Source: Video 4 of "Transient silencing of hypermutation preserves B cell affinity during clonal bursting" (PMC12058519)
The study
The authors ask how B cells in germinal centres of mouse lymph nodes combine rapid division with mutation of their antibody genes, using sequencing, simulations and a live reporter of the cell-cycle kinase CDK2.

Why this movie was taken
It is intravital multiphoton imaging through a window over the inguinal lymph node of a living, anaesthetised mouse, 36 h after anti-DEC-OVA, an antibody-antigen conjugate used to make DEC-205-expressing germinal centre B cells receive strong T cell help. The companion Video 3 shows no such treatment. Transferred B1-8hi B cells express H2B–GFP (green, chromatin) and DHB–tdTomato (red), a reporter that is nuclear when CDK2 activity is low and moves to the cytoplasm as activity rises. Stacks of 20 planes, 5 µm apart, were taken every minute; the printed clock runs from 0 to about 1 h 53 min. The view changes from a wide field (scale bar 30 µm) to a closer one (10 µm), with white arrowheads added; whether the clock restarts between views is not stated. The paper does not identify the red objects lacking green.

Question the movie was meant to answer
Where is the CDK2 reporter in these B cells, and does its location change over time, including around any division?

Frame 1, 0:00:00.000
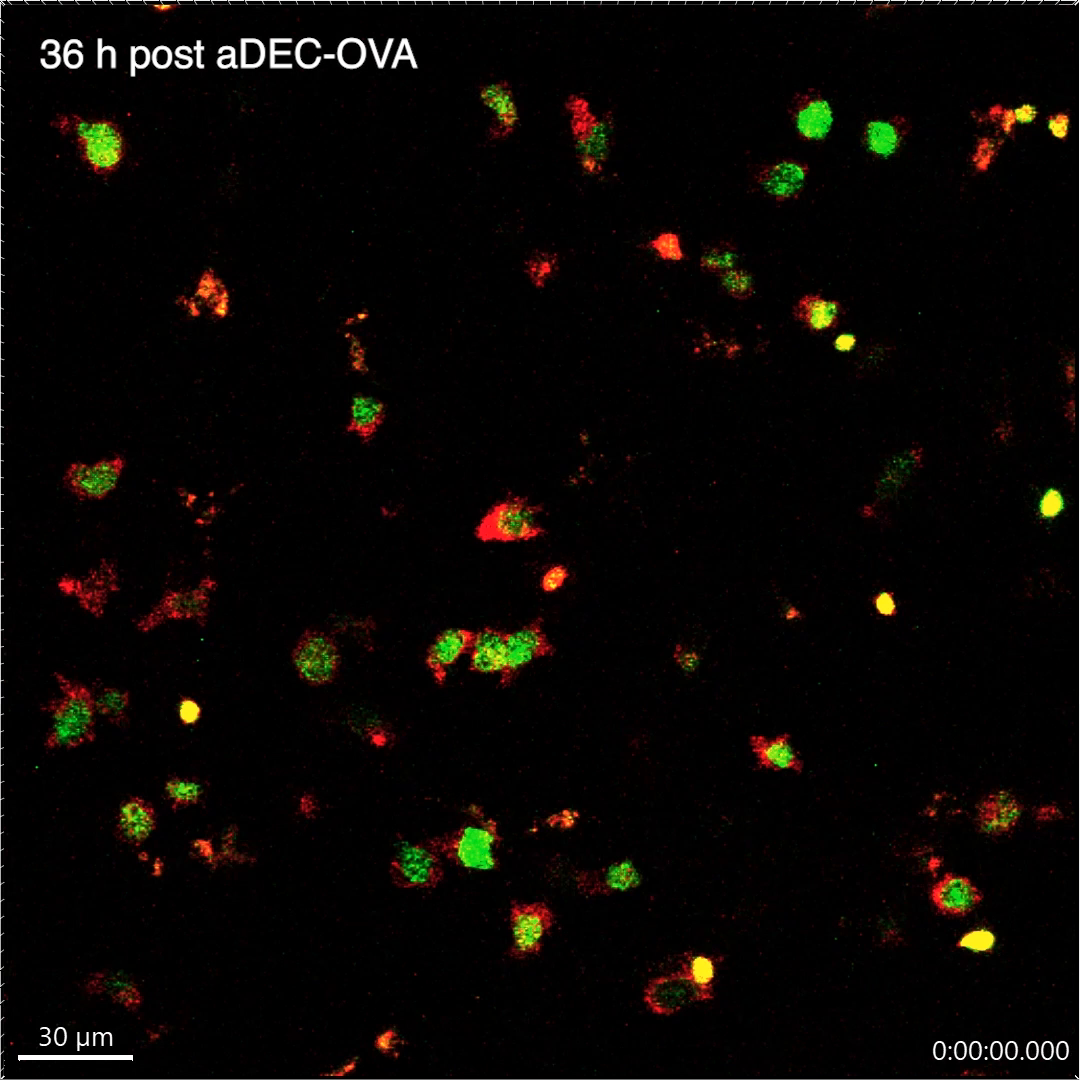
Germinal centre B cells alternate between testing their antibodies, competing for T cell help, and dividing. Anti-DEC-OVA carries antigen into DEC-205-expressing B cells, which present its peptides to follicular helper T cells. In other work, the strong help that follows induces Myc and cyclin D3 and drives several rounds of division. DHB–tdTomato reports each cell's CDK2 state: phosphorylation by CDK2 drives the reporter out of the nucleus, so a nuclear signal marks a quiescent or early G1-like state, and exclusion marks commitment and progress through S and G2. H2B–GFP outlines the chromatin and should reveal mitosis. The movie asks whether helped cells pause in a CDK2-low state, including after division.

At 36 h, many B cells already appear CDK2-active, with tdTomato forming a rim or a lopsided cap around an H2B-marked nucleus. The caps probably reflect the polarised cytoplasm of crawling cells. Some nuclei contain mixed signal, suggesting lower activity, although overlapping cells in depth could mimic this. Small, compact bodies bright in both markers may be dying cells with condensed contents rather than CDK2-low cells. The granular tdTomato-channel objects lacking H2B–GFP are unidentified; macrophages holding debris are one possibility. No clear mitotic figure is evident, and one frame cannot show reporter movement.

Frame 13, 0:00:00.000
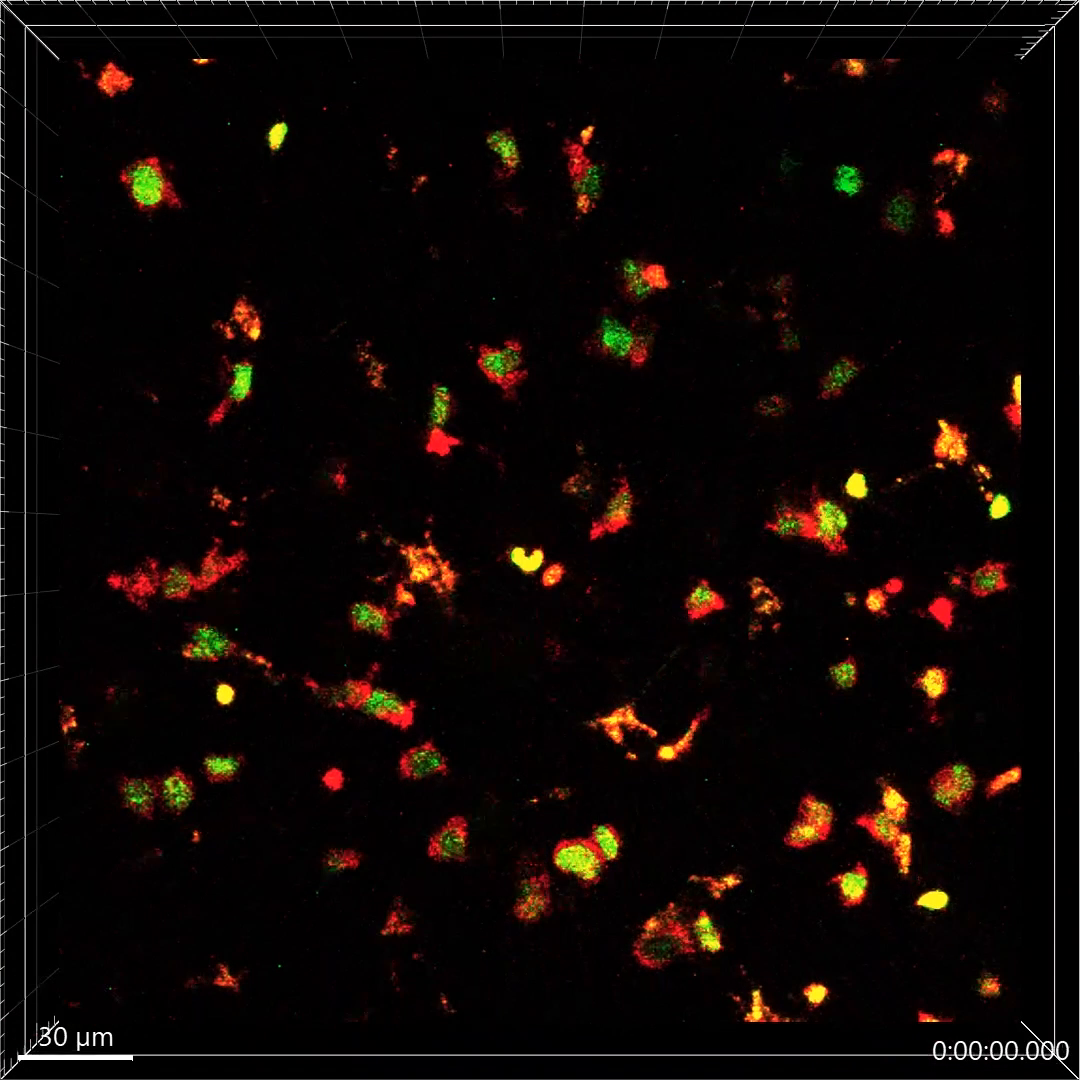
The B cells have not visibly changed their CDK2 state: the clock stays at zero while the display passes through the depth of the node, so cells that appear or vanish in place are at other levels, not arriving, dividing or dying. Throughout this depth, many helped B cells still hold DHB–tdTomato mainly around H2B–GFP nuclei, consistent with widespread CDK2 activity; some have mixed nuclear signal and may be less active. The large, strongly labelled nucleus now touching a smaller one is not evidence of division, because the pair came into view with depth.

Deeper levels also reveal branched cells with granular signal in both channels but no discrete H2B-marked nucleus. Their shape and lack of a nucleus argue against ordinary transferred B cells and strengthen the macrophage guess, with swallowed debris or autofluorescence supplying the signal, though stromal or dendritic cells remain possible. Reporter movement is still untested.

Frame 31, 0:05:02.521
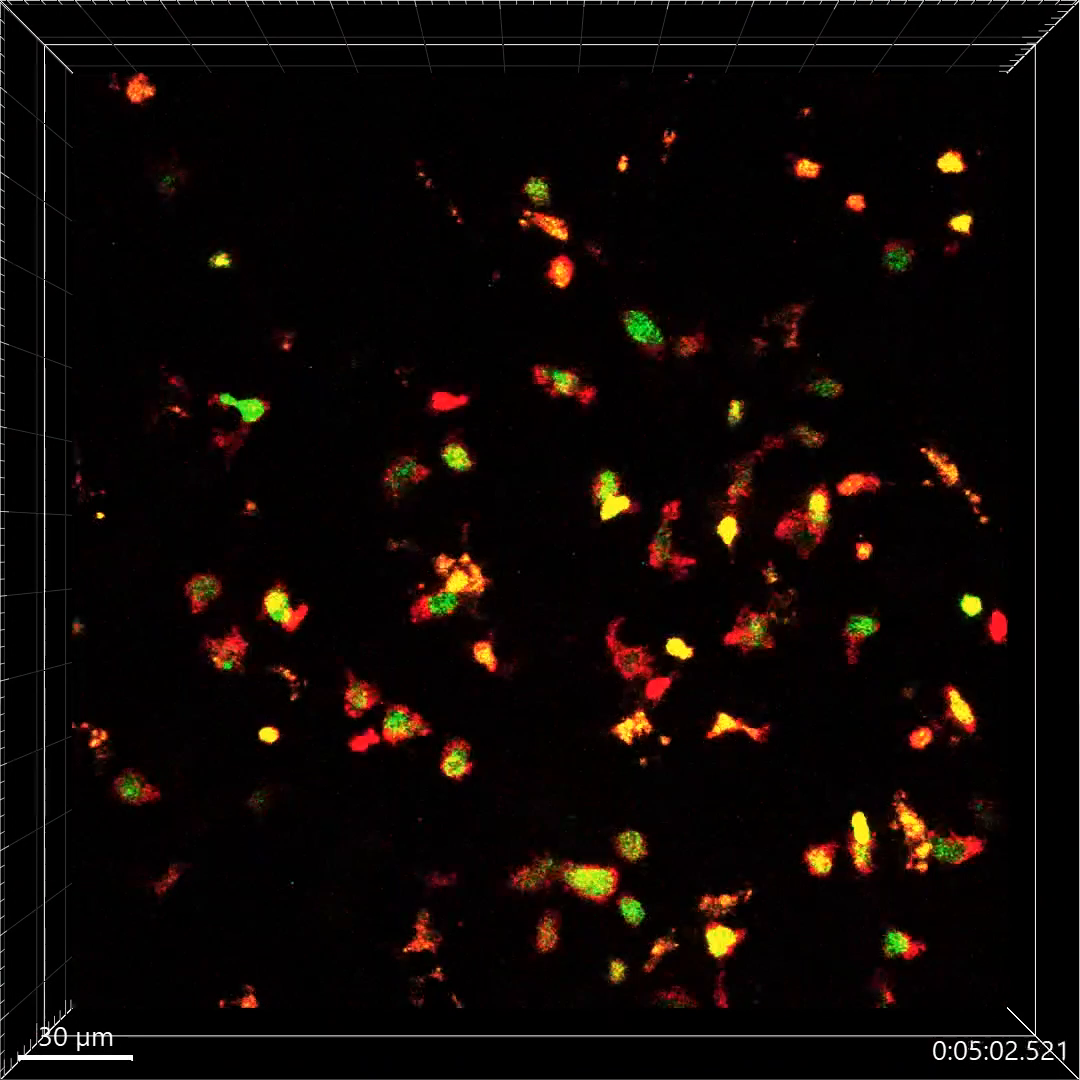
The germinal centre B cells are crawling within a more stationary network, and no cell that can be followed clearly moves its CDK2 reporter between compartments. The large and small nuclei that touched at time zero still touch at one minute but lie apart by five, as expected if two separate cells had met in passing. Many B cells still carry DHB–tdTomato as a rim or trailing cap around H2B–GFP. One strongly H2B-labelled nucleus bends, then narrows into unequal lobes. It is probably being squeezed during migration, although its outline alone cannot exclude a mitotic stage.

The branched, granular cells stay near their original places while reshaping their arms, which fits resident macrophages. The compact bodies bright in both markers also move, and one changes from a crescent to a teardrop within a minute. They may be living cells with nuclear reporter and low CDK2 activity, but movement does not settle this: in other germinal centres, fragments of dead B cells also migrate (PMC7614509). Five minutes is short for a CDK2 transition, and the changing depth and fast movement make many identities uncertain.

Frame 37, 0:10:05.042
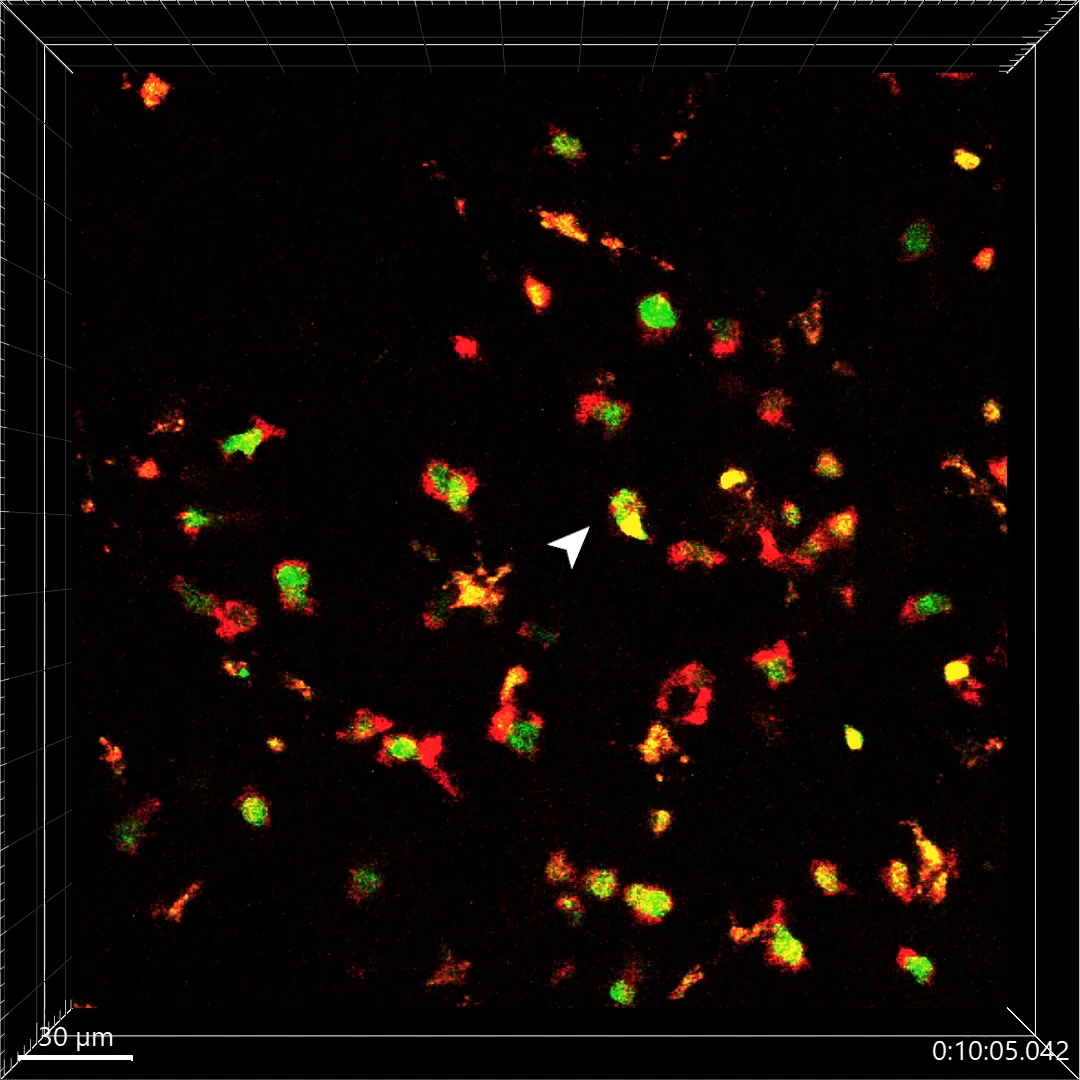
The helped B cells keep crawling and deforming, and one CDK2-active cell is now singled out, though it shows no division yet. When first arrowed, at eight minutes, it holds DHB–tdTomato as a patchy rim around its H2B–GFP nucleus. By ten minutes a wedge bright in both markers lies against it. A similar bright body touched a nucleus here at five minutes, so this is more likely a neighbour pressing or overlapping than a daughter cell or reporter entering the nucleus.

Elsewhere, a large H2B-marked nucleus stretches into a crescent at eight minutes and rounds up again by ten without splitting, which favours squeezing during migration. The branched, granular cells remain in place, still consistent with macrophages. Some tdTomato-only objects behave differently: one appears to stretch into a thread and become compact again within minutes, so these objects deform and move, but whether they are whole cells or fragments is unknown. CDK2 transitions remain unseen.

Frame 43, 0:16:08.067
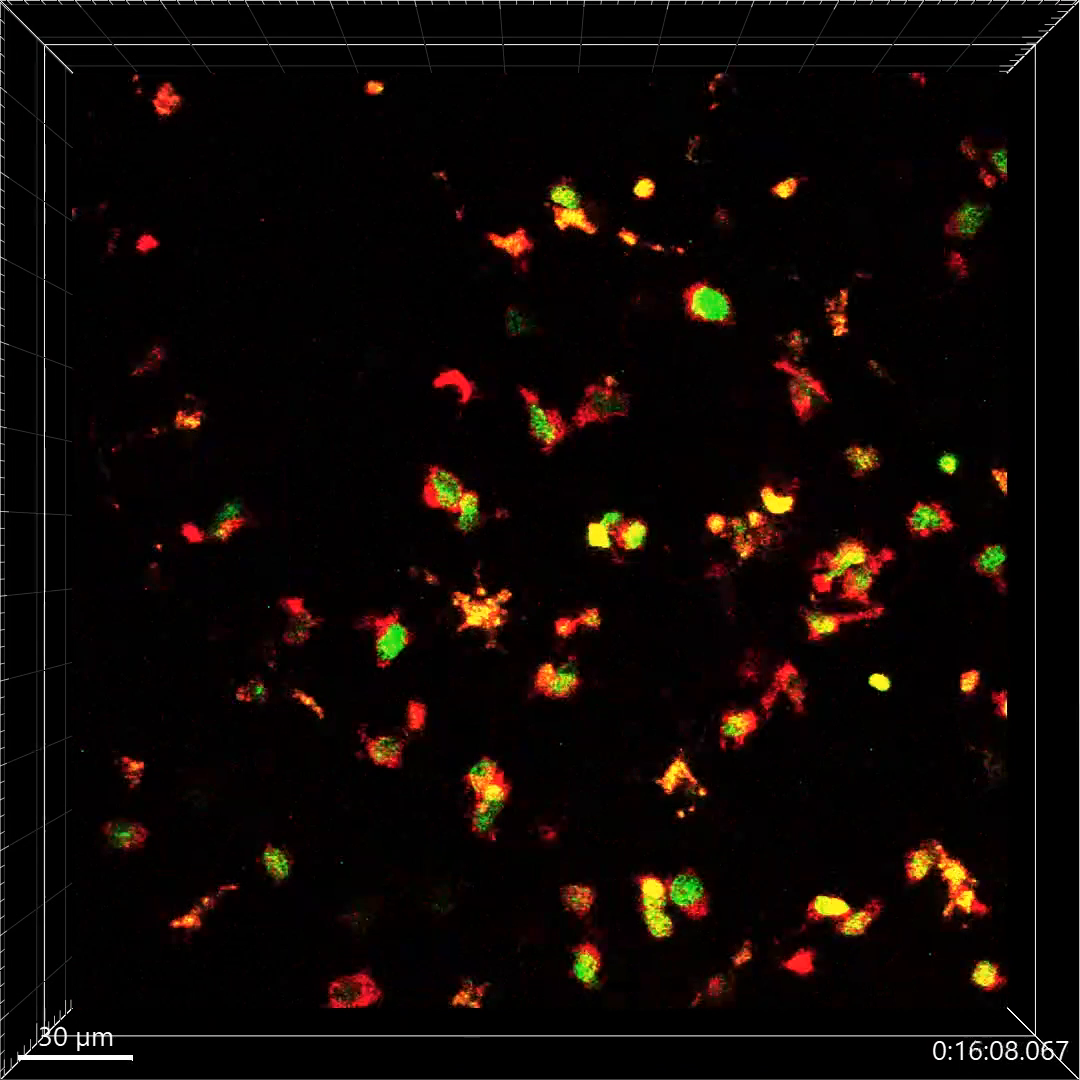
The arrowed B cell may be dividing. At twelve minutes it is rounded, with DHB–tdTomato mixed through the H2B–GFP area instead of confined to a rim. By fourteen minutes two unequal H2B masses flank a reporter-rich middle, and at sixteen they remain close. Breakdown of the nuclear envelope would mix the compartments before chromatin separates, without requiring a fall in CDK2 activity. However, the masses lack the clear, matched plates of anaphase, so overlapping neighbours remain possible, and the daughters' CDK2 state cannot yet be read.

The compact body bright in both markers is a separate object: it stands clear at twelve minutes, then returns beneath the pair and moves to its other side, supporting the earlier neighbour reading. Its movement fits either a small living cell, possibly CDK2-low, or a drifting cell fragment. Elsewhere, two separate CDK2-active cells seem to meet and lie together, imitating division. The large, strongly H2B-labelled cell keeps its reporter rim, so its CDK2 activity appears sustained.

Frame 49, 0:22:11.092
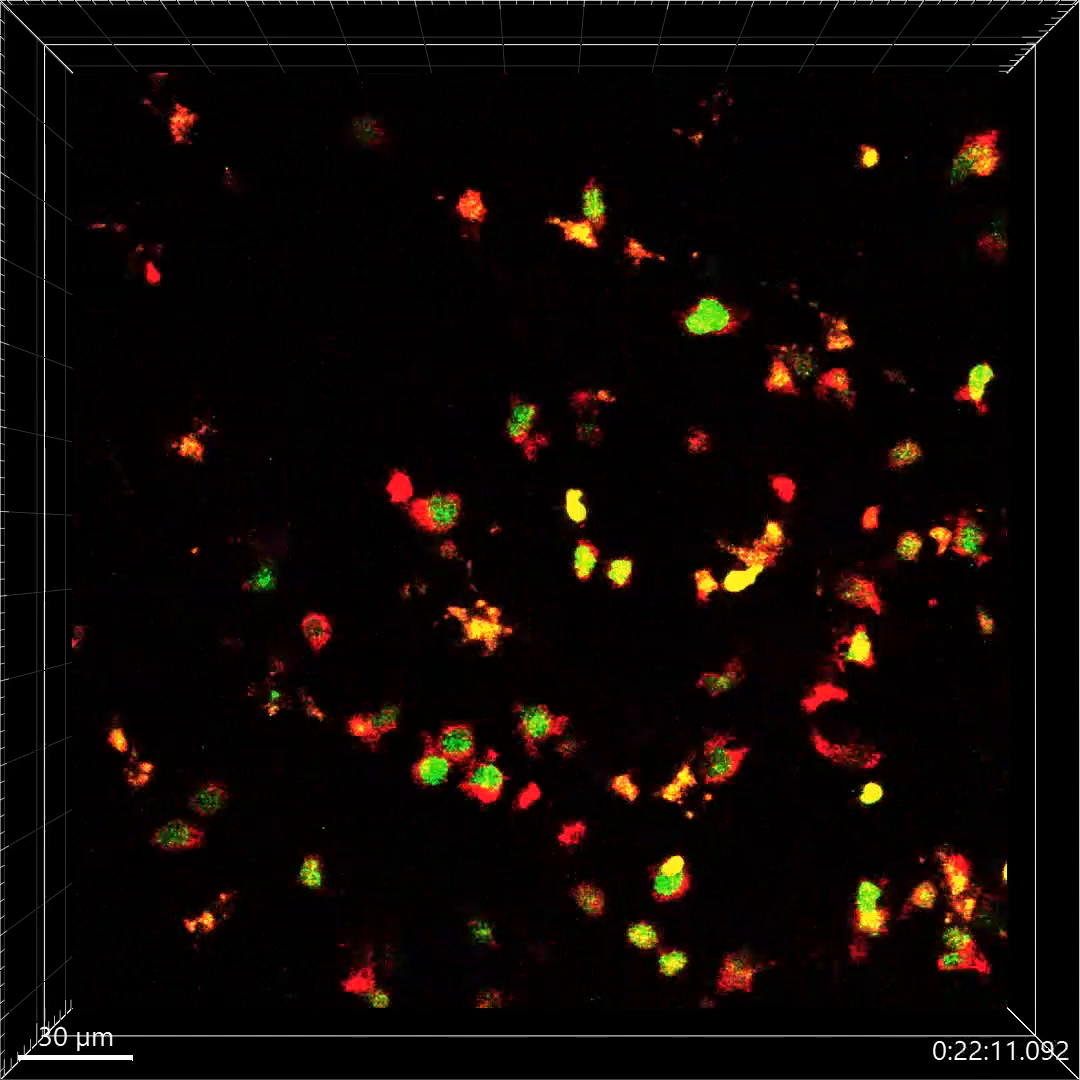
The candidate division now looks more convincing, and the two possible daughters may share a low-CDK2 state. The compact body beside them stretches into a bar by eighteen minutes and has crawled clear by twenty-two, exposing two small, similar-sized H2B-labelled cells about 10 µm apart. Both carry DHB–tdTomato mixed through the H2B area with little rim, as expected if the reporter returns to re-formed nuclei once CDK2 activity falls after mitosis. The body covered one partner for several minutes, however, so their kinship is unproven, and cytoplasm overlying a nucleus could also mix the signals. Another small pair with mixed signal separates, overlaps and separates again, which is not a new division.

Migration remains a strong confounder: a CDK2-active cell travels roughly 35 µm in six minutes to join two others. The large H2B-marked cell keeps its reporter outside a deforming nucleus, so its CDK2 activity persists. The branched cells stay in place.

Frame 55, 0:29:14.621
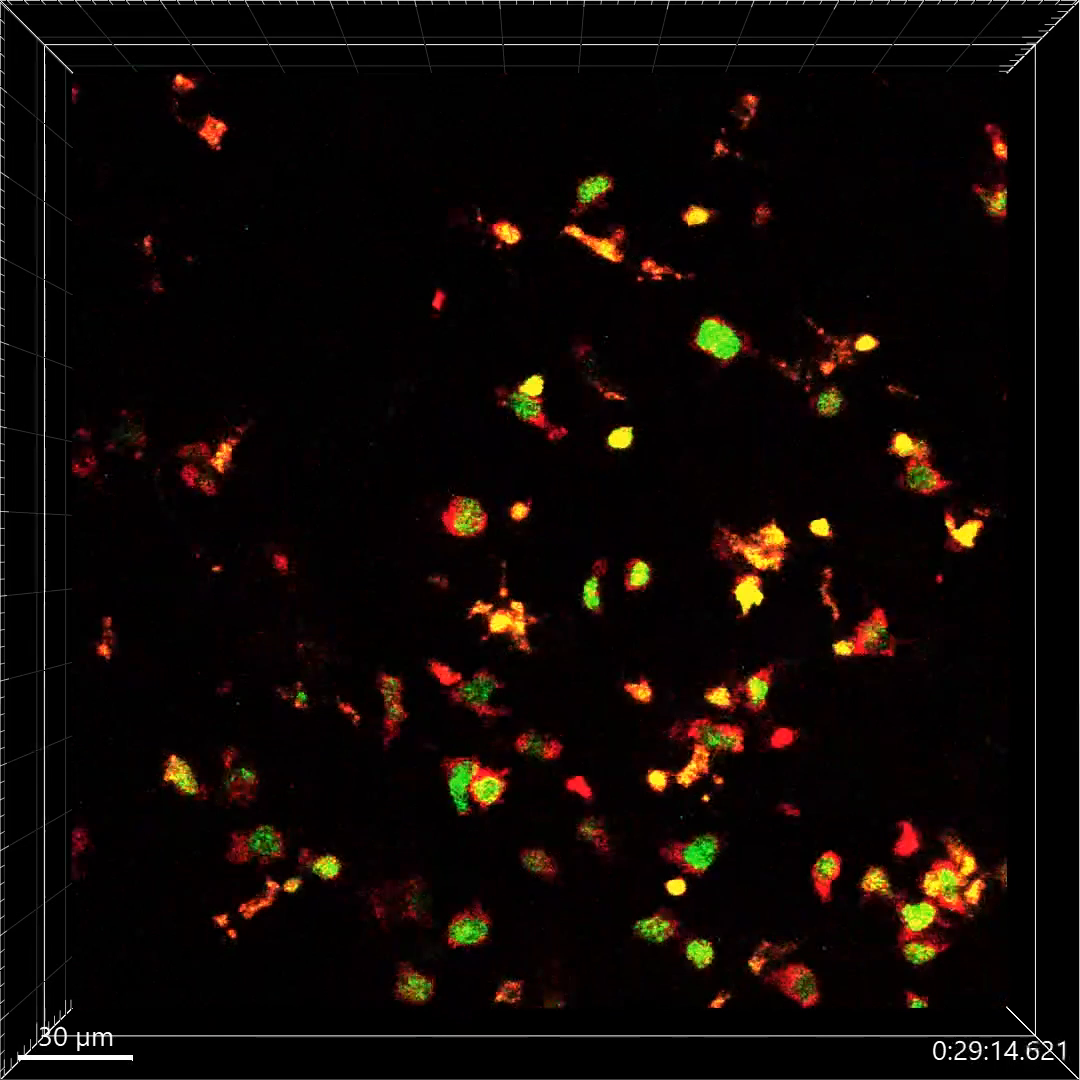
The possible daughters may be returning towards a CDK2-active pattern instead of settling into a pause. At 24 minutes both are round, with DHB–tdTomato still mixed through the H2B–GFP area. By 29 they have moved a little farther apart; one is narrow, with reporter mostly in a cap beyond its nucleus, and the other has a clearer nucleus within a reporter rim. If these are daughters, the shared low-CDK2 state I suggested was brief or never fully reached. Strong T cell help could favour such early CDK2 activity, but cell rotation, changing depth and a compact body passing one partner at 26 minutes could also alter the pattern.

The other small pair also drifts apart and looks less mixed. Near the central B cell cluster, one H2B-marked nucleus becomes a bar, then a crescent around a neighbour, favouring squeezing over metaphase. The large H2B-marked cell stays undivided with its reporter outside the nucleus, so its CDK2 activity persists.

